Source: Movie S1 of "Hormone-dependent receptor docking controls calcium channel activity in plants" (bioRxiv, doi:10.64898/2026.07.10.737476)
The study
The authors examine how the auxin receptor AFB1 works in Arabidopsis thaliana roots. They use an engineered receptor, ccvAFB1, designed to bind only a synthetic auxin, cvxIAA, which the plant's own auxin receptors cannot recognise.

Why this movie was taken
It tests the engineered receptor-ligand pair with a calcium readout. Two living seedling roots are filmed side by side in a microfluidic chip on a vertical spinning disk microscope: Col-0 wild type (left, "WT") and a line expressing ccvAFB1-mScarlet (right, "ccvAFB1"). Both express the calcium reporter GCaMP3 (green, brighter when cytosolic calcium rises). Magenta shows ccvAFB1-mScarlet in the right root and also a fluorescent dextran tracer in the medium; the treatment solution contains less tracer, so a drop in medium brightness marks the solution change. Mock solution flows first, then 500 nM cvxIAA from time 0 (label "cvxIAA"). Frames are 7 s apart; the printed clock (m:s) runs from -01:45 to 08:24. Scale bar 50 µm.

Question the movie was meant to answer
Does the GCaMP3 signal change in either root around the solution change, and if so, when and where?

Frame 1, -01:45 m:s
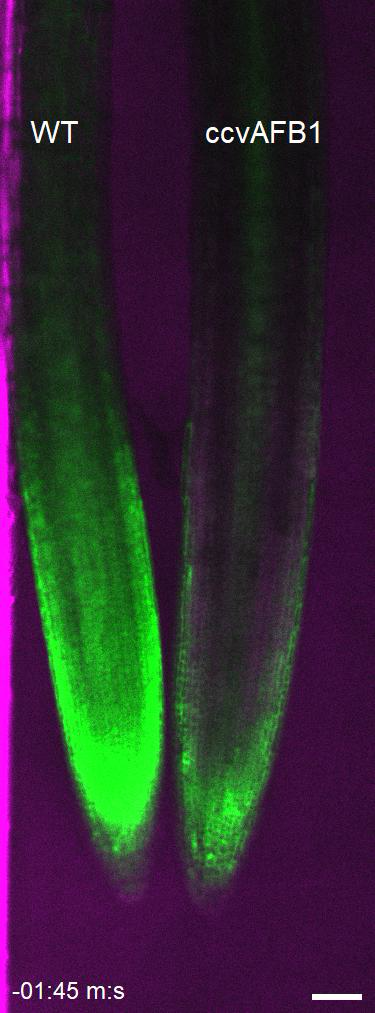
Auxin normally enters root cells partly through the AUX1 importer and binds TIR1/AFB receptors. In earlier work, the largely cytoplasmic AFB1 drove the fastest responses: within seconds to minutes, membrane depolarisation, calcium entry requiring the channel CNGC14, and slowed elongation. Here the engineered receptor should let cvxIAA engage AFB1 alone, while wild type tests whether the ligand, or the change of flow, acts without it.

Both roots are still in mock solution, with the tracer-bearing medium evenly bright, so their calcium reporter shows a resting pattern. In wild type, GCaMP3 is strongest in the meristem and the outer cell layers flanking it, and fades through the elongating tissue. In the ccvAFB1 root it is much dimmer, patchy among the cells of the tip, and traces the outer layers and a faint central strand, probably the vascular cylinder. Faint ccvAFB1-mScarlet marks the tissue above the tip, suggesting that receptor is present where elongation begins.

The difference between roots need not mean different resting calcium: GCaMP3 expression, partial transgene silencing or focal depth could explain it. Each root is therefore best judged against its own baseline, and the saturated wild-type meristem could hide a further rise. A single frame cannot show whether calcium is already fluctuating.

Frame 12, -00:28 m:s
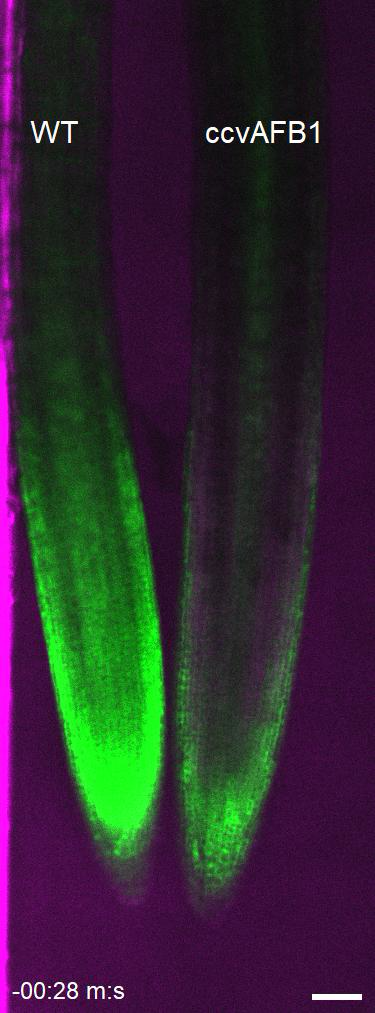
Both roots stay near resting calcium in mock solution, with no coordinated rise or travelling wave in GCaMP3. The wild-type meristem and its flanking layers keep the same graded signal, though saturation would hide small changes in the brightest tissue. The tracer shows no clear drop, so this is still the pre-treatment baseline.

The ccvAFB1 root is quiet overall but not perfectly static. A few bright cells along its outer flank and near the tip fade over tens of seconds while their neighbours hold steady. These may be small spontaneous calcium transients ending, or cells slipping out of focus. Either way, a response to cvxIAA would have to exceed this scattered, cell-by-cell variation.

Both tips advance, the ccvAFB1 tip at about 6.8 µm/min and the wild-type tip at about 2.5 µm/min. Wild type's older tissue stays still, so stage drift is not the cause and elongation behind the meristem probably drives most of it, although the ccvAFB1 root's older tissue moves too, from growth beyond view or sliding. These rates give each root a growth baseline. The engineered receptor therefore causes no obvious sustained calcium rise before its ligand arrives.

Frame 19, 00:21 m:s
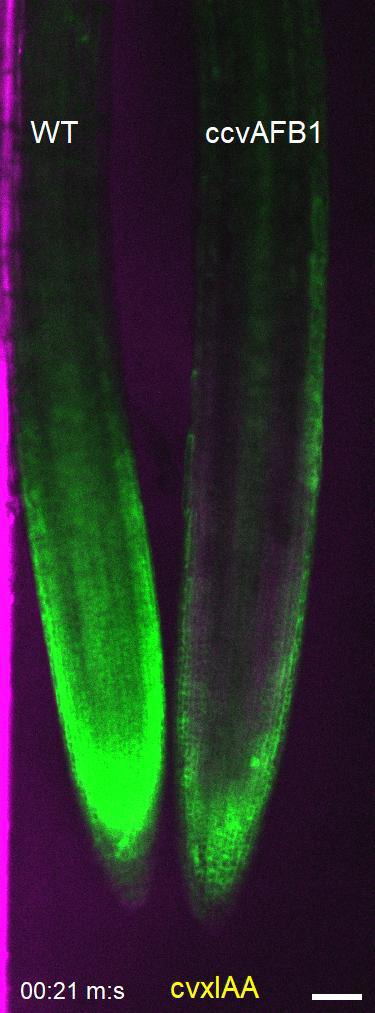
The ccvAFB1 root begins a calcium response within about 14 s of the marked switch, in the outer cell layer, probably epidermis, of its elongating and older tissue. GCaMP3 leaves its baseline there by 00:07 along the flank facing away from wild type and roughly doubles by 00:21, with faint cell files also emerging further from the tip. This runs along many neighbouring cells, so it exceeds the scattered baseline flicker. The meristem barely changes, apart from one flank cell that lights up around the switch and stays bright.

The responding side fits ligand delivery: tracer falls first beside this flank, from about 20 s before time 0, and lingers between the roots. The order along the root does not: new solution passes the tip several seconds before the older tissue, yet the older surface responds first, so those cells probably react or take up ligand faster. Probably cvxIAA engages ccvAFB1 and opens calcium channels, perhaps CNGC14; no transcriptional step seems likely at this speed.

Wild type shows no general rise. One small spot in its root cap, probably a columella cell or two, starts brightening at about 00:07; a lone spot could be spontaneous. New solution is still reaching its flanks, so a response to flow or ligand is not yet excluded.

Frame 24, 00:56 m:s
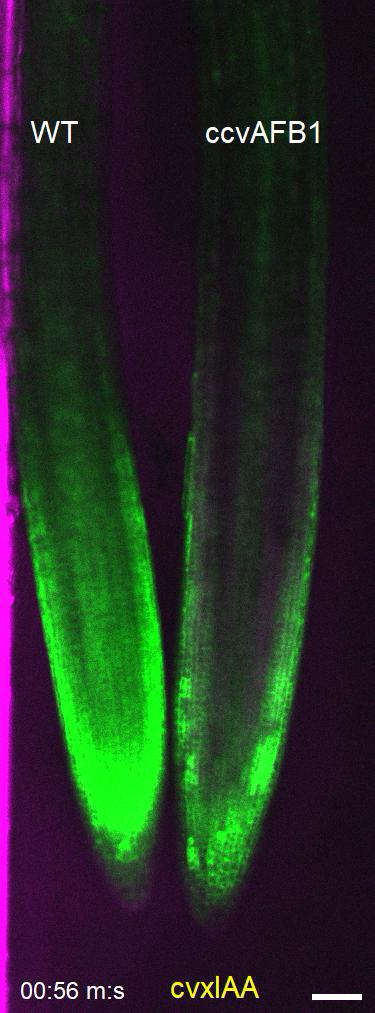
The calcium response in the ccvAFB1 root now moves into its meristem and the adjoining young elongating tissue, while the early surface rise in older tissue fades. Around the flank cell that lit up first, GCaMP3 brightens in neighbouring cells until they form a continuous patch by 00:56, and cell files just above it brighten too. The flank facing wild type follows from about 00:35 as separate bright cells, a lag that fits later ligand arrival between the roots. The inner meristem rises by only about a third, which could be light from the outer layers, so the response is mainly at the surface, although reporter expression may be weak inside.

The older flank's decline, to half its peak by about 00:42, suggests a transient there, probably as channels close and pumps clear calcium, while entry persists nearer the tip. The growing patch could reflect cell-to-cell spread or simply neighbours reaching threshold at different times.

Wild type shows no comparable rise in its epidermis or elongating tissue even as tracer declines further around it, strengthening the case that cvxIAA acts through ccvAFB1. Its root-cap spot becomes nearly saturated by 00:35 but recruits no neighbours, and its saturated meristem remains uninformative.

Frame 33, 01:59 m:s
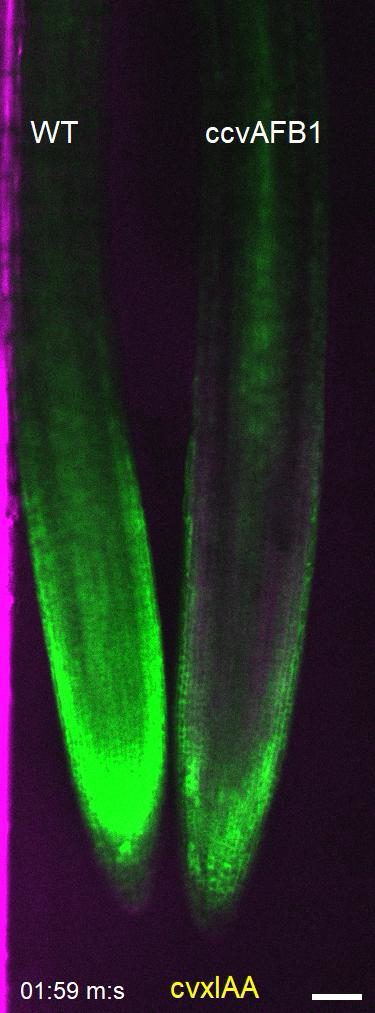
The calcium response in the ccvAFB1 root now moves inward. Beside the first-responding flank, GCaMP3 reaches the tissue just around the central strand of the older region, probably inner cortex or endodermis, at about 01:03–01:24, and the strand itself, probably the vascular cylinder, about 20 s later. The oldest strand in view leads from about 01:00, and by 01:59 the signal extends tipward into the elongating region. The order fits cvxIAA moving inward, though a signal relayed from the surface could produce it too. ccvAFB1-mScarlet does not exceed wild-type background in this older core, so either a relay or undetected receptor is needed.

Near the tip, the flank patch starts fading from its upper end after about 01:03, while its lower part stays strong until about 01:24. On the flank facing wild type, cap cells near the tip fade, but a meristem group peaks later and is still bright at 01:59. Calcium clearance probably overtakes entry in each tissue in turn, even though ligand is presumably still flowing.

The ccvAFB1 tip slows from about 6.8 to 5 µm/min, while wild type keeps about 2.5. In earlier work, auxin slowed root elongation within 2 min through AFB1 (PMC10264606), so this probably reports growth inhibition. Wild type shows neither the inward sequence nor a surface transient, which argues against flow alone as the cause.

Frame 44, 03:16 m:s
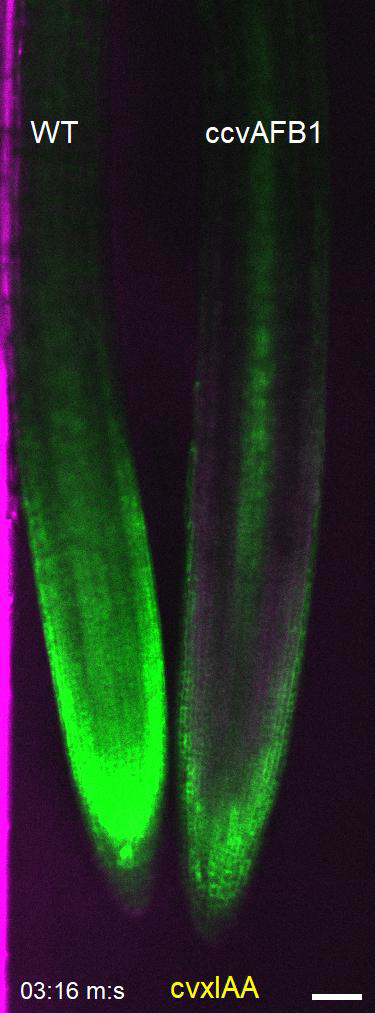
The inner calcium response of the ccvAFB1 root keeps advancing tipward. GCaMP3 in the central strand, probably the vascular cylinder, now reaches through the elongating region toward the upper meristem, while the older strand behind it dims. Each stretch of core thus seems to rise and recover in turn, as the surface did. The leading edge covers roughly 250 µm in 77 s, about 3 µm/s, having started faster, at 4–5 µm/s. That is far slower than salt-induced calcium waves, which reach about 420 µm/s (PMC4894940), but close to the tipward stele wave of 1.56 cm/h, or 4.3 µm/s, evoked when auxin was applied to root hairs (PMC5862985). A slow calcium wave, movement of ligand along the strand, or an inward delay that lengthens toward the tip would all fit.

Near the tip, the outer response keeps subsiding: the flank patch loses its strong continuous signal and the opposite flank's bright cells dim. Brief flashes in single cells around 02:48 and 03:02 resemble baseline flicker rather than a second wave.

The ccvAFB1 tip keeps its slower advance, just under 5 µm/min. Wild type shows no new calcium rise outside its uninformative saturated meristem, and its cap spot stays bright without spreading.

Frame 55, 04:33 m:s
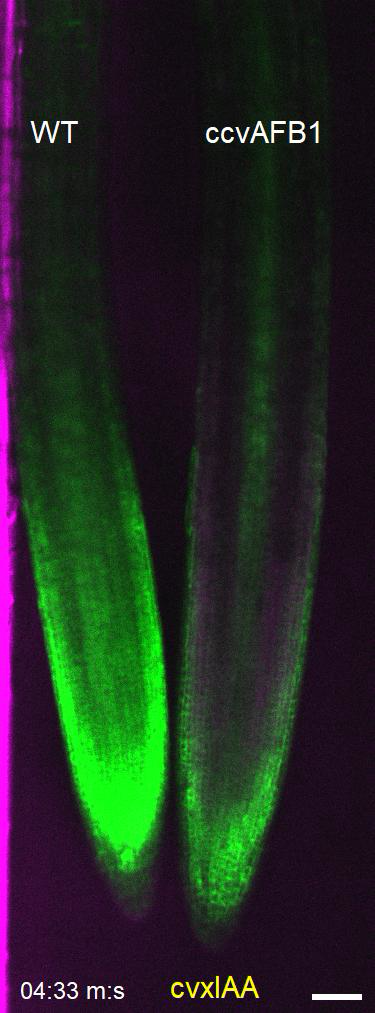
The core of the ccvAFB1 root is now recovering. GCaMP3 dims along its central strand, first in the older tissue and then in the elongating region, where it falls about halfway back toward baseline by 04:33. The front creeps only a few tens of micrometres further, weakening from a doubling of signal in elongating tissue to about a quarter above rest, and is lost roughly 260 µm behind the tip, near the upper meristem. The inner response is probably fading as it travels, with calcium export overtaking entry. Lower reporter expression in the younger core could also hide its leading edge.

On the flank facing away from wild type, a group of neighbouring cells near the tip, probably lateral root cap or young epidermis, brightens at 03:51, stays bright for about half a minute and has largely faded by 04:33. It includes the site of the single-cell flash at 03:02. A short stretch of cell file higher in the outer meristem rises more weakly over the same period. These are local transients, perhaps renewed channel opening under continuing cvxIAA, but baseline cells also flickered, so a ligand effect is uncertain.

Wild type still shows no comparable sequence, consistent with the response requiring ccvAFB1.

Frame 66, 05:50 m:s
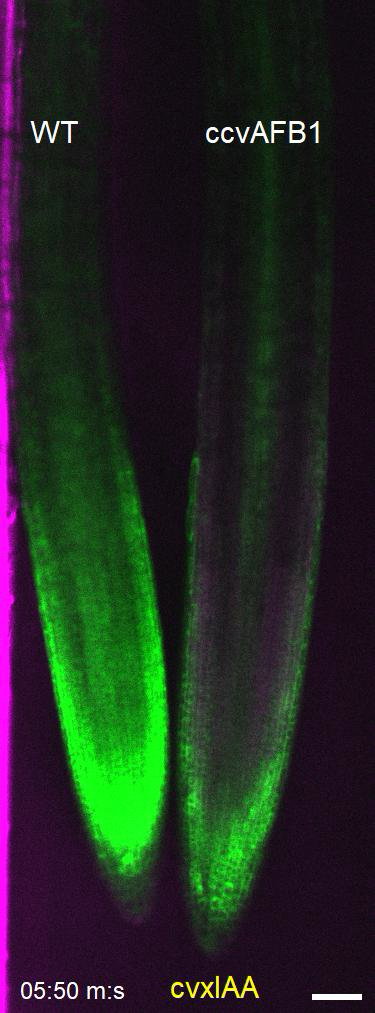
The ccvAFB1 root's core keeps returning toward rest, while its outer meristem shows only local calcium transients. GCaMP3 dims further along the elongating part of the central strand, to roughly a quarter above baseline, and shows no advance into the meristem, which supports the idea that the inner response dies out as it travels.

On the flank facing away from wild type, short stretches of cell file brighten one after another, first at about 05:22–05:29 and then a different stretch nearer the tip at 05:50. The flank as a whole rises by only a few percent, so this is no coordinated second response. On the opposite flank, a few outer-meristem cells brighten from about 04:54 to 05:29 and then fade. Continuing cvxIAA may let individual cells reopen their calcium channels as they regain responsiveness, but such flicker was also present in mock solution.

The ccvAFB1 tip still advances at about 5 µm/min, below its pre-treatment 6.8, so the slowing outlasts the main calcium transient; wild type continues at close to its own baseline rate. The part of the slowing due to cell elongation is uncertain, because older tissue in the ccvAFB1 root also slows. Wild type shows no new calcium rise outside its saturated meristem.

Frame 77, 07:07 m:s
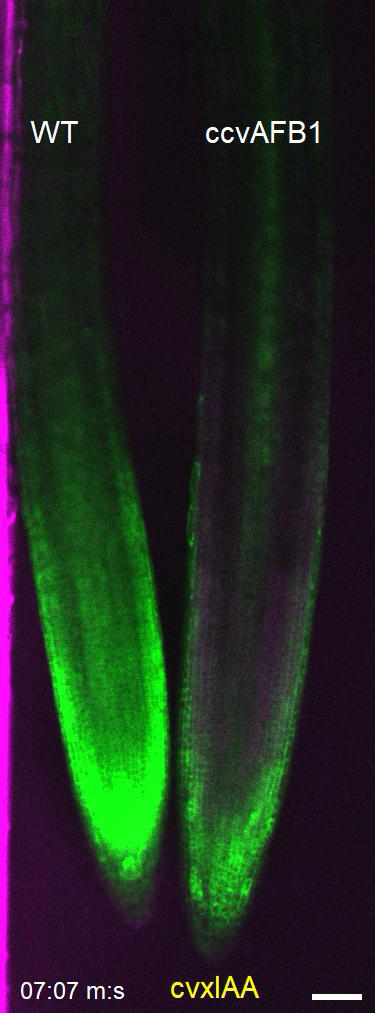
The ccvAFB1 root has no new organ-wide calcium wave and now shows mainly local transients at its tip. On the flank facing away from wild type, a small cluster of neighbouring cells, probably lateral root cap or young epidermis, brightens sharply at 06:18, holds until about 06:39 and has faded about halfway by 07:07. This is the same place that lit up at 03:51, so these cells can respond repeatedly. Cells on the opposite flank strengthen by 06:25 and then decline. The tissue between them shows no travelling signal, so these look like separate events in which channels open briefly and pumps then clear the calcium, although their near coincidence leaves a shared trigger possible. Higher up the outer meristem, one short stretch of a cell file brightens from about 06:46 and is still bright at 07:07; the same stretch rose briefly at 05:50.

None of these transients grows into a second wave, and the central strand keeps a weak signal without advancing. Continuing cvxIAA may make repeated transients likelier, but they resemble the baseline flicker in kind, so this remains a guess. Wild type shows no new calcium rise outside its saturated meristem.

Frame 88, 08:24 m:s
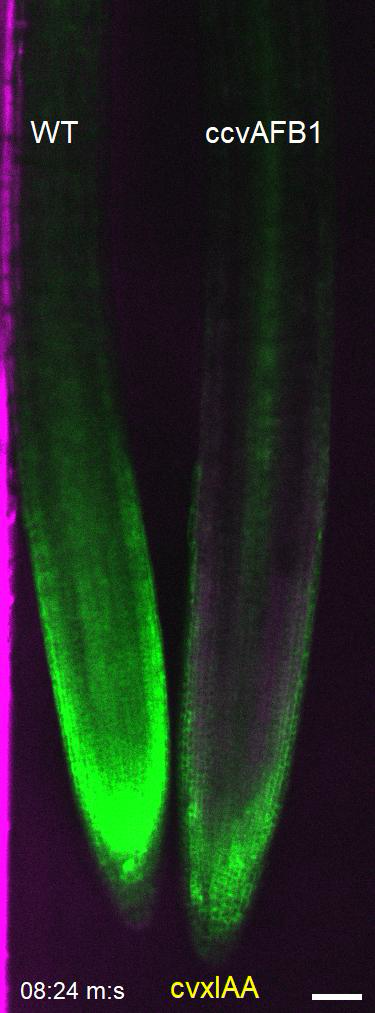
The ccvAFB1 root has settled into a quieter state, although cvxIAA is presumably still flowing. In the outer meristem facing away from wild type, GCaMP3 fades by about 07:35 in the short stretch of cell file that was bright at 07:07. On the opposite flank, one small spot of probably a cell or two brightens weakly around 07:56–08:03 and then dims. These isolated events do not spread, so they still resemble baseline flicker. The central strand keeps a weak signal without advancing, and no second wave forms.

Calcium entry therefore does not stay high throughout the treatment. The receptor pathway or its channels may desensitise, or pumps may balance a smaller continuing influx; GCaMP3 cannot separate these. The tip's advance does not recover with calcium: it is now about 4 µm/min, so slowing probably needs no sustained large calcium rise, although a late decline could have other causes.

Wild type shows no new rise outside its saturated meristem, only a slow fade that fits bleaching, and its tip still advances near its own baseline rate. This supports dependence on ccvAFB1. With one root per line here and no mock-to-mock switch, however, a flow response peculiar to the ccvAFB1 root is not strictly excluded.

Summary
AFB1 is an auxin receptor that drives very fast responses; here cvxIAA should engage only the engineered version, and GCaMP3 reports the resulting cytosolic calcium. In mock solution both roots stay near rest, apart from scattered single-cell flickers in the ccvAFB1 root. Within about 14 s of the marked switch, calcium rises in that root's outer cells, probably epidermis, along the flank where tracer falls first; older and elongating tissue responds before the tip, although new solution passes the tip first. By 00:56 the rise occupies a patch of outer meristem and young elongating tissue, while older surface cells recover. From about 01:00 the response moves inward, through the tissue around the central strand and then into the strand, probably vascular, where it runs tipward at roughly 3–5 µm/s. It fades by 04:33–05:50, near the upper meristem. Later activity is local and brief. The ccvAFB1 tip slows from about 6.8 to 4.7 µm/min after the switch; wild type keeps about 2.5. Probably ccvAFB1 opens calcium channels, then export or desensitisation lowers calcium in each tissue. Wild type shows no comparable sequence, only one root-cap spot that brightens from 00:07 without spreading.

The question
Yes: GCaMP3 changes around the switch in the ccvAFB1 root, with no general change in wild type. The outer flank rises by 00:07–00:21, the outer meristem by 00:56 and the central strand from about 01:00, still strong at 03:16; most signal has subsided by 05:50, with a weak residue in the strand. Comparing −01:45 with 00:21 and 03:16 shows this best. The movie answers when and where clearly for the ccvAFB1 root, but only partly for wild type, whose meristem is saturated. The contrast supports a receptor-dependent response to cvxIAA. A companion movie with a mutated ccvAFB1 shows a similar surface-then-core response and a wild type without the cap spot. One root per line here, unequal reporter signal and no mock-to-mock switch leave cause and reproducibility less certain.

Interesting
First, the core responds about a minute or more after the surface, and its signal advances tipward at a speed close to the stele calcium wave of 4.3 µm/s reported after auxin was applied to root hairs (PMC5862985). This could reflect ligand penetration, cell-to-cell relay or tissue-specific delays; the receptor tag is not detectable in the oldest core that responds. I am fairly sure of the order and speed, unsure of the mechanism. Expressing ccvAFB1 only in epidermis or only in the vascular cylinder would separate them.

Second, calcium falls although cvxIAA is presumably still flowing, while the tip stays slowed. Receptor signalling or channels may desensitise, or export may catch up. The decline is clear; its cause is not, and slower growth in one root needs repeats. Washout and repeat pulses, stepped doses and simultaneous membrane-potential recording would test this.

Third, one meristem flank cell brightens around the switch, before a continuous patch forms around it by 00:56. It may be an initiating cell, or merely the most sensitive or earliest exposed; since baseline cells also flicker, coincidence is possible. My confidence in a causal role is low. Repeats with reversed flow, laser ablation of early cells or blocked plasmodesmata could test it.

